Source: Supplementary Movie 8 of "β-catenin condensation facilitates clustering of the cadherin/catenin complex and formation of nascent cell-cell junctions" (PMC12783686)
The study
The authors examine how β-catenin, a core component of the cadherin cell-cell adhesion complex that links E-cadherin to α-catenin and the actin cytoskeleton, is organised at the cell cortex and at contacts between cells, using purified proteins and cultured epithelial cells.

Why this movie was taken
It tests what disrupting the actin network does to β-catenin. Live human colorectal cancer cells (HCT116) carry mEGFP on their endogenous β-catenin; the single greyscale channel shows this protein (brighter means more signal). Cytochalasin D, a drug that disrupts actin, was added during imaging at 2 µg/ml. Single panel, spinning disc confocal, 60× objective, 37 °C. The printed clock is hours:minutes:seconds relative to drug addition, from -00:05:00 to 00:30:00; the last frame is labelled "+ CytoD". There are 8 frames, so about 5 min apart if evenly spaced (inferred). Scale bar 10 µm.

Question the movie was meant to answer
Does the distribution of β-catenin signal in the cells change after Cytochalasin D is added, and if so how, where and when?

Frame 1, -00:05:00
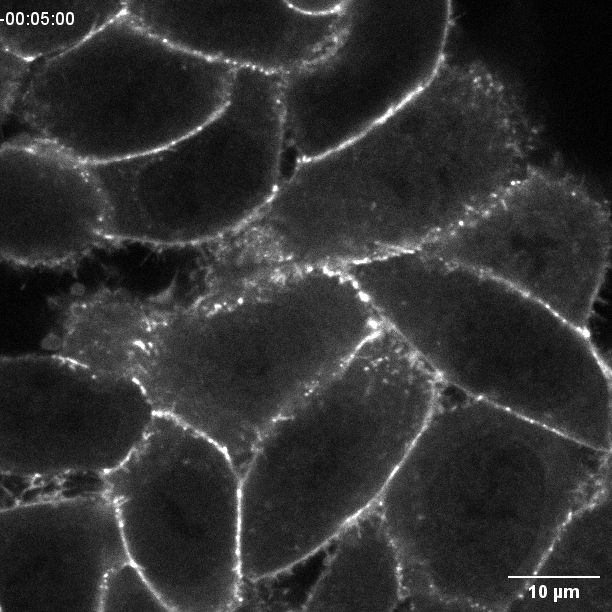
These HCT116 cells form a cohesive epithelial sheet, held together largely by E-cadherin, whose extracellular domains bind those of neighbouring cells. Inside each cell, β-catenin binds the cadherin tail and recruits α-catenin, which couples the complex to cortical actin. Actin in turn is known from other systems to help cluster these complexes and to hold membranes together under tension. β-catenin also has a soluble pool that can act in Wnt signalling, and HCT116 cells are known to carry a stabilising mutation in one allele. Cytochalasin D caps the growing barbed ends of filaments, so adding it asks how far β-catenin's arrangement depends on an intact, dynamic actin network.

Five minutes before the drug, the junctions are intact and most β-catenin-mEGFP sits at cell-cell contacts, well above a dim, diffuse cytoplasmic pool. The contacts are not uniform: some carry a nearly continuous line, while others break into bright clusters, as around the upper edge of the central cell. Broader speckled bands are probably contacts tilted through the optical section. Where cells face open space, β-catenin is weaker and punctate, with fine spikes, and thin threads span some gaps between neighbours, suggesting actin-supported protrusions. This is the baseline for judging the drug's effect.

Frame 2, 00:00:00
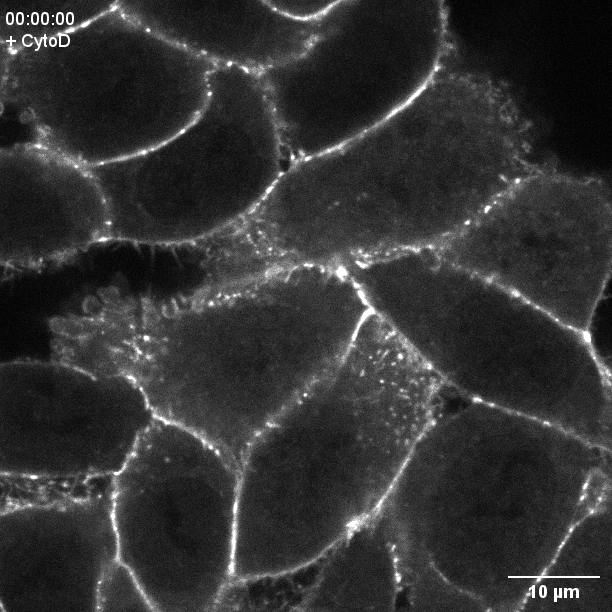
The sheet is still remodelling its contacts with a working actin network. The clock reads zero, so the drug has had little or no time to act, and these changes are best read as normal turnover.

β-catenin remains concentrated at the junctions, with no obvious shift into the cytoplasm, but local contacts are rearranging. Near its upper vertex, the contact between the central cell and its lower neighbour has tightened from a ragged, clustered stretch into a smooth, bright line. Next to it, β-catenin puncta now spread across the neighbour's corner; they are probably small adhesions on a tilted or overlapping membrane, though vesicles or a slight focus change could look similar. The small gap between the upper cells has narrowed.

At the open space, the central cell's edge has formed rounded folds and loops, while fine spikes extend from the cell opposite, consistent with active protrusion. Clusters therefore come and go without the drug, so a drug effect must exceed this level of change.

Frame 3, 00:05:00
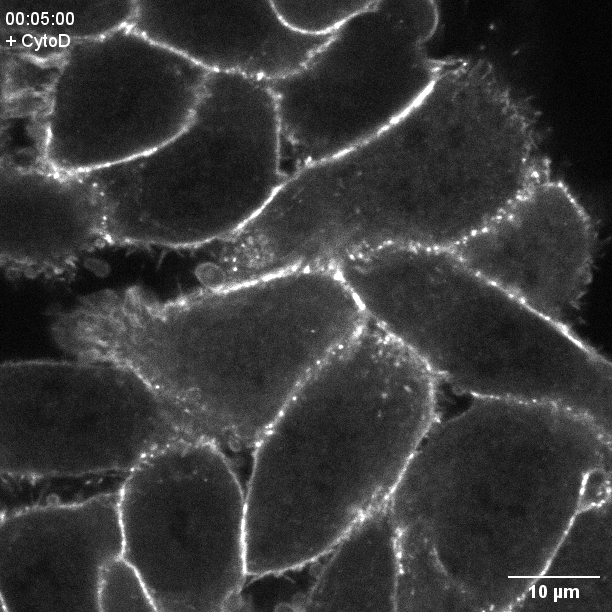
Five minutes into Cytochalasin D, the cells have begun to loosen locally, but adhesion holds and β-catenin's junctional pattern is overall no patchier than at baseline. Many contacts are, if anything, brighter and more even: the central cell's upper contact has become a thick, continuous band, and the spotted contact between the upper cell and the small outer cell has filled in. Relaxing or tilting membranes could thicken contacts in this way. Cell interiors have also brightened, by roughly 10–20%, so a general change in brightness probably contributes and nothing points to β-catenin moving between membrane and cytoplasm.

The loosening is patchy. Near its upper vertex, the smooth line between the central cell and its lower neighbour has broken into puncta within a broader band, and the sharp line between the central cell and the rounded cell below it has widened into a speckled zone. A gap has opened at the central cell's lower vertex, and the outer cell's free edge has drawn inward, suggesting an altered balance of tension. Rounded, β-catenin-outlined bodies in the open spaces may be blebs, but similar ones edged the central cell before the drug, and spikes persist. Much of this overlaps with baseline remodelling or could come from a focus shift, so it is only a possible early drug effect.

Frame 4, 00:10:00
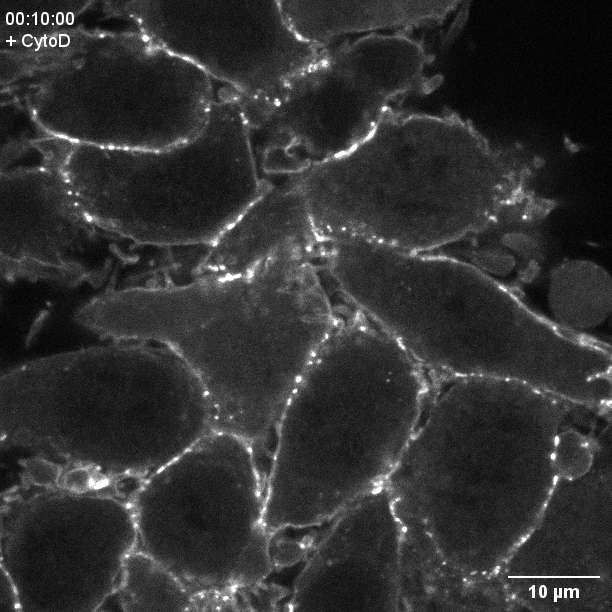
The drug's effect now clearly exceeds baseline remodelling: the cells are retracting and their junctions are coming apart into separate adhesive spots. β-catenin has gone from nearly continuous lines to bright puncta joined by faint membrane. Brightness along the upper-left cell's lower contact now varies almost twice as much as five minutes ago, and across the sheet the share of dimly labelled membrane has about doubled. Contacts are also shrinking: the long bright contact of the large upper cell has shortened from about 19 to 10 µm and survives as short segments. The central cell's upper band has thinned to a dim edge with a few intense patches, so its thickening was transient.

The short, strong contact between the central cell and the long right-hand cell has parted into two thin membranes with folds between them. Other new gaps end at bright β-catenin clusters that probably still hold the membranes together. The central cell's ruffled front has become a smooth tapered process, and the upper cell's spiky free edge has withdrawn, consistent with failing actin-driven protrusion. Bleb-like bodies and a smooth round body about 7 µm across appear where the small outer cell lay; its fate is unclear.

Cytochalasin D is known in other cells to collapse actomyosin into foci, which could gather cadherin-catenin complexes or tear weaker stretches apart. Cytoplasmic β-catenin has not risen further, favouring regrouping over wholesale release.

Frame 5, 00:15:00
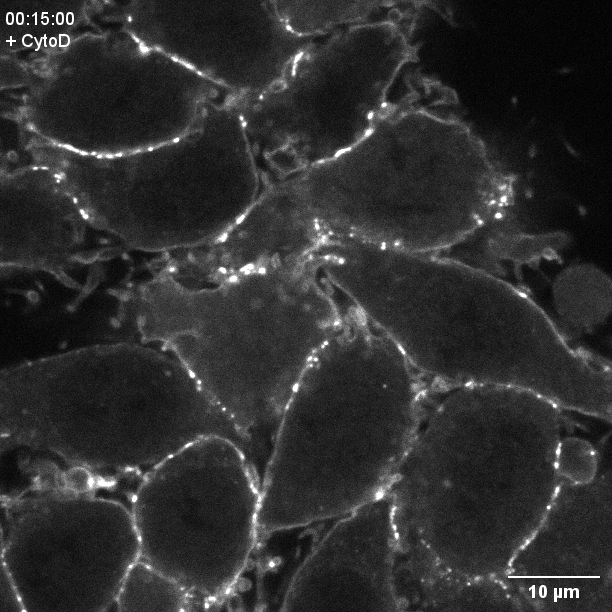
The drug-treated cells are still retracting and regrouping their adhesions, but the sheet is not simply falling apart. The central cell has pulled its tapered process back by roughly 7 µm, leaving a blunt lobe, and its lower tip has lifted off the rounded cell, opening a gap. The upper cell's outer protrusion has also shrunk, gathering scattered β-catenin into a compact group of intense puncta. Residual actomyosin contraction without protrusive assembly would probably produce these retractions, drawing cadherin-catenin complexes together.

β-catenin is becoming patchier in several places: the central cell's upper contact now carries a few large spots, and the long right-hand cell's outer edge has dimmed to a thin line with an isolated bright focus. Elsewhere, separated membranes have come back together, notably along the lower part of the contact between the central cell's lower neighbour and the rounded cell beside it. Adhesion therefore persists, and gaps are partly reversible. Tangled membrane folds at the central vertex suggest slack cortex. Cytoplasmic β-catenin still shows no clear rise, supporting local redistribution, although focus shifts may alter some spots.

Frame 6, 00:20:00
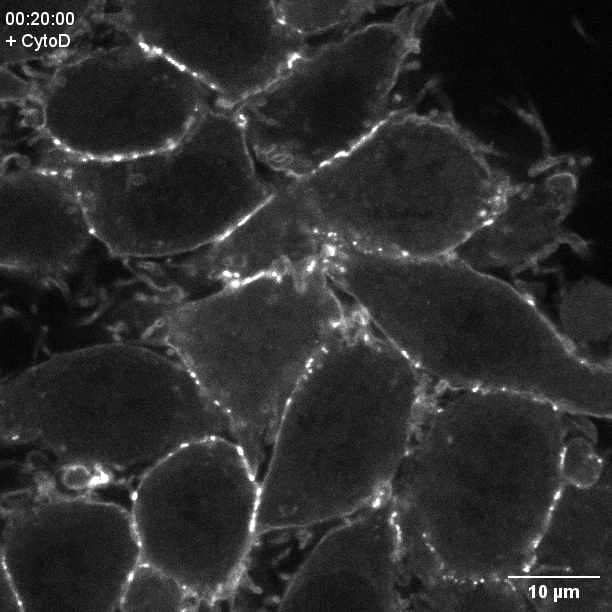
The cells are still losing area at some free edges, while β-catenin along a few surviving contacts consolidates. The central cell has drawn in its blunt lobe by another 2–3 µm, leaving worm-like β-catenin-bearing membrane threads in the vacated space. Similar threads crowd the gap beneath its lower neighbour. These are probably retraction fibres and slack membrane that the weakened cortex no longer holds flat; the ridged folds beside the widened gap between two upper cells fit this. At the central cell's lower tip the change is opposite: a dim tongue of membrane has refilled much of the gap above the rounded cell.

The large spots on the central cell's upper contact now form a short, bright bar, and a spotted contact just above has become a straighter, smoother line. Clusters may be coalescing where membranes are pressed or pulled together, although tilt or focus could contribute. Other contacts stay beaded, and across the sheet β-catenin is as patchy as before, so consolidation is local. Small β-catenin-outlined rings about 1.5 µm across now lie inside the cell below the upper-left one, near its contacts; they may be endocytic vesicles or membrane infoldings. The upper cell's cluster of outer puncta has thinned as a lobed, thinly outlined body enlarges beside it, perhaps a bleb or a neighbour's protrusion. Cytoplasmic β-catenin still shows no clear rise.

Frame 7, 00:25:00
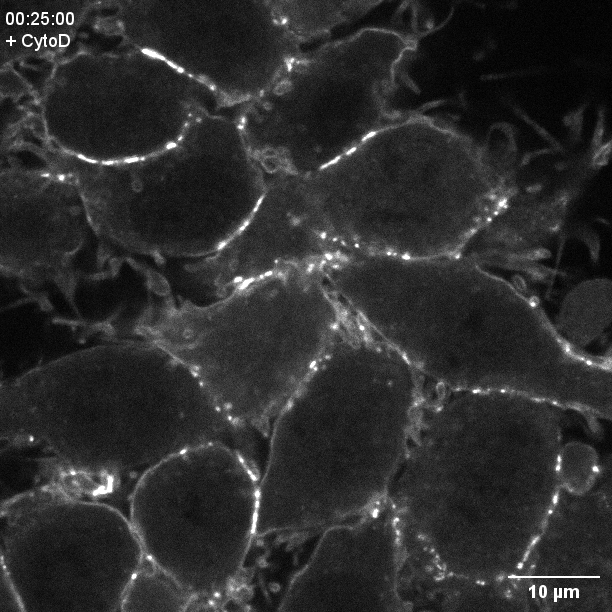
The cells are continuing to partition their contacts into strong adhesive segments and weak, nearly bare membrane, while net retraction is no longer uniform. The upper-left cell's lower contact has condensed from a string of beads into a few elongated bars of β-catenin, and the contact above it has done the same. By contrast, the rounded cell's left side has lost most of its bright spots just where it is pulling away from its neighbours, although its right contact stays strong. Probably cadherin-catenin clusters merge where membranes remain apposed and disperse where they part.

The central cell's lower tip has withdrawn by roughly 3 µm, reopening the gap above the rounded cell, yet its left corner has spread by 2–3 µm into a frayed fringe over its neighbour. This may be slack membrane folding outward rather than renewed actin-driven protrusion. The lobed outer body has lost its outline and now looks like a dim, finger-edged flap, making a bleb less likely. More straight fibres suggest a slightly lower focal plane, which could exaggerate these changes. Cytoplasmic β-catenin still shows no clear rise.

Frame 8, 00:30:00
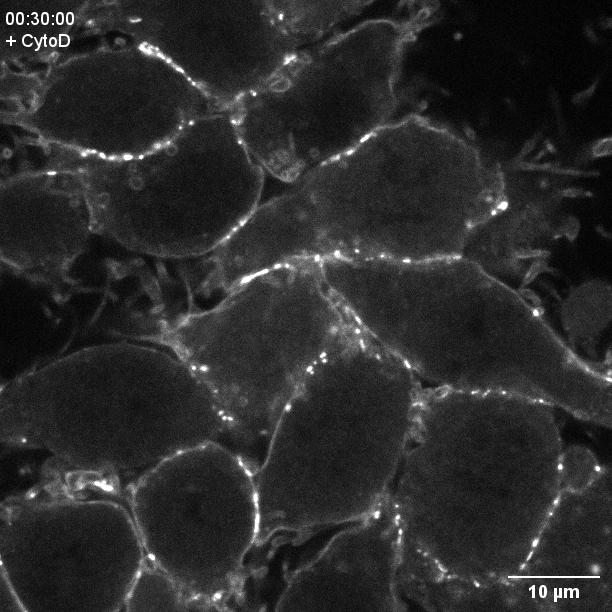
The weakened sheet is still shuffling its adhesions rather than settling into fixed strong and weak segments. The bars of β-catenin on the upper-left cell's lower contact and on the contact above it have broken back into beads, and the neighbouring bar on the next cell down has faded to small spots. Merging is therefore not steady, even where membranes stay apposed. Two contacts went the other way: on the central cell's upper contact the clusters have become a longer, smoother line, and the large upper cell's contact with the long cell has become straighter and more even. Clusters probably join and split as slack membranes shift, though tilt or focus could contribute.

The central cell's left fringe has withdrawn by roughly 3 µm, leaving fibres across the gap, which supports slack membrane over renewed protrusion. The β-catenin-outlined rings inside the cell below the upper-left one persist and are now more numerous near its contacts, so they are not a momentary fold.

After 30 minutes, β-catenin remains mostly at membranes without an obvious general cytoplasmic rise. Its patchiness rose mainly between 5 and 15 minutes and has changed little since, even as individual clusters moved. Under the drug, junctions became patchier and shorter without clustering or adhesion being abolished, which is what weaker actin support would probably do.

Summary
In this HCT116 sheet, E-cadherin binds across cell contacts while β-catenin links its tail to α-catenin and cortical actin. From -5 to 0 min, β-catenin lay mainly along contacts as lines mixed with clusters, which the cells were already remodelling. At 5 min, a few stretches loosened, but many contacts looked brighter and more even, and overall patchiness had not changed. By 10 min the effect was clear: lines split into bright foci joined by dim membrane, gaps opened, contacts shortened (one from about 19 to 10 µm) and cells drew in their free edges. From 15 to 20 min the cells retracted further, leaving folded membrane and fibres, while some foci joined into bars. From 25 to 30 min the clusters kept rearranging without the sheet becoming much patchier, and two contacts regained a fairly smooth line. Probably, Cytochalasin D removed the actin support that spreads adhesion complexes evenly and holds membranes taut, while cadherin binding kept many cells attached. Neither actin nor tension was imaged.

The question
Yes, the distribution changes. Between -5 and 5 min, β-catenin is still largely in long junctional lines. From 10 min it sits in separate bright foci along many contacts, with thinly labelled membrane between them and on retracting edges. Variation in brightness along labelled membranes rises from about 0.32 of the mean up to 5 min to 0.38 at 15 min, then stays at 0.38–0.40; the dim share goes from about 15% to 40%. Blurring lowers this variation, so defocus alone is an unlikely cause. At 30 min the pattern persists unevenly. Cell interiors brighten by roughly 10–20% at 5 min together with the contacts; by 30 min most are near baseline and a few remain 10–30% higher, so there is no general release into the cytoplasm. The movie answers where and when clearly at the level of pattern, but only partly as to cause: it shows one field without a vehicle control or actin label, and focus shifts are possible.

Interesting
First, foci outlast the loss of continuous contact and can rejoin or split. In untreated cells of the same line, two clusters also come together within about two minutes, so joining is not special to the drug, and five-minute intervals miss most such events. Prior work describes cadherin clusters without actin tethering as transient and mobile (PMC9299298), which fits this shuffling, though residual actin foci could hold them. I am moderately confident. Imaging actin and E-cadherin together, with latrunculin, FRAP and calcium removal, would test this.

Second, neighbouring contacts differ: at 30 min the central cell's upper contact is smooth while its lower neighbour's contact remains beaded, and the rounded cell lost its spots on the side where membranes parted. Membrane apposition or local tension may set this. The difference is clear in this plane, but the cause is a guess. Z-stacks, laser ablation and a myosin inhibitor would help.

Third, β-catenin-outlined rings about 1.5 µm across lie inside the cell below the upper-left one from 20 min and are more numerous by 30 min, possibly endocytosed junction membrane or infoldings. Confidence is low. A membrane-impermeant dye, washed out or quenched outside the cells, would separate sealed vesicles from infoldings; endosome markers and dynamin inhibition would test the endocytic route.

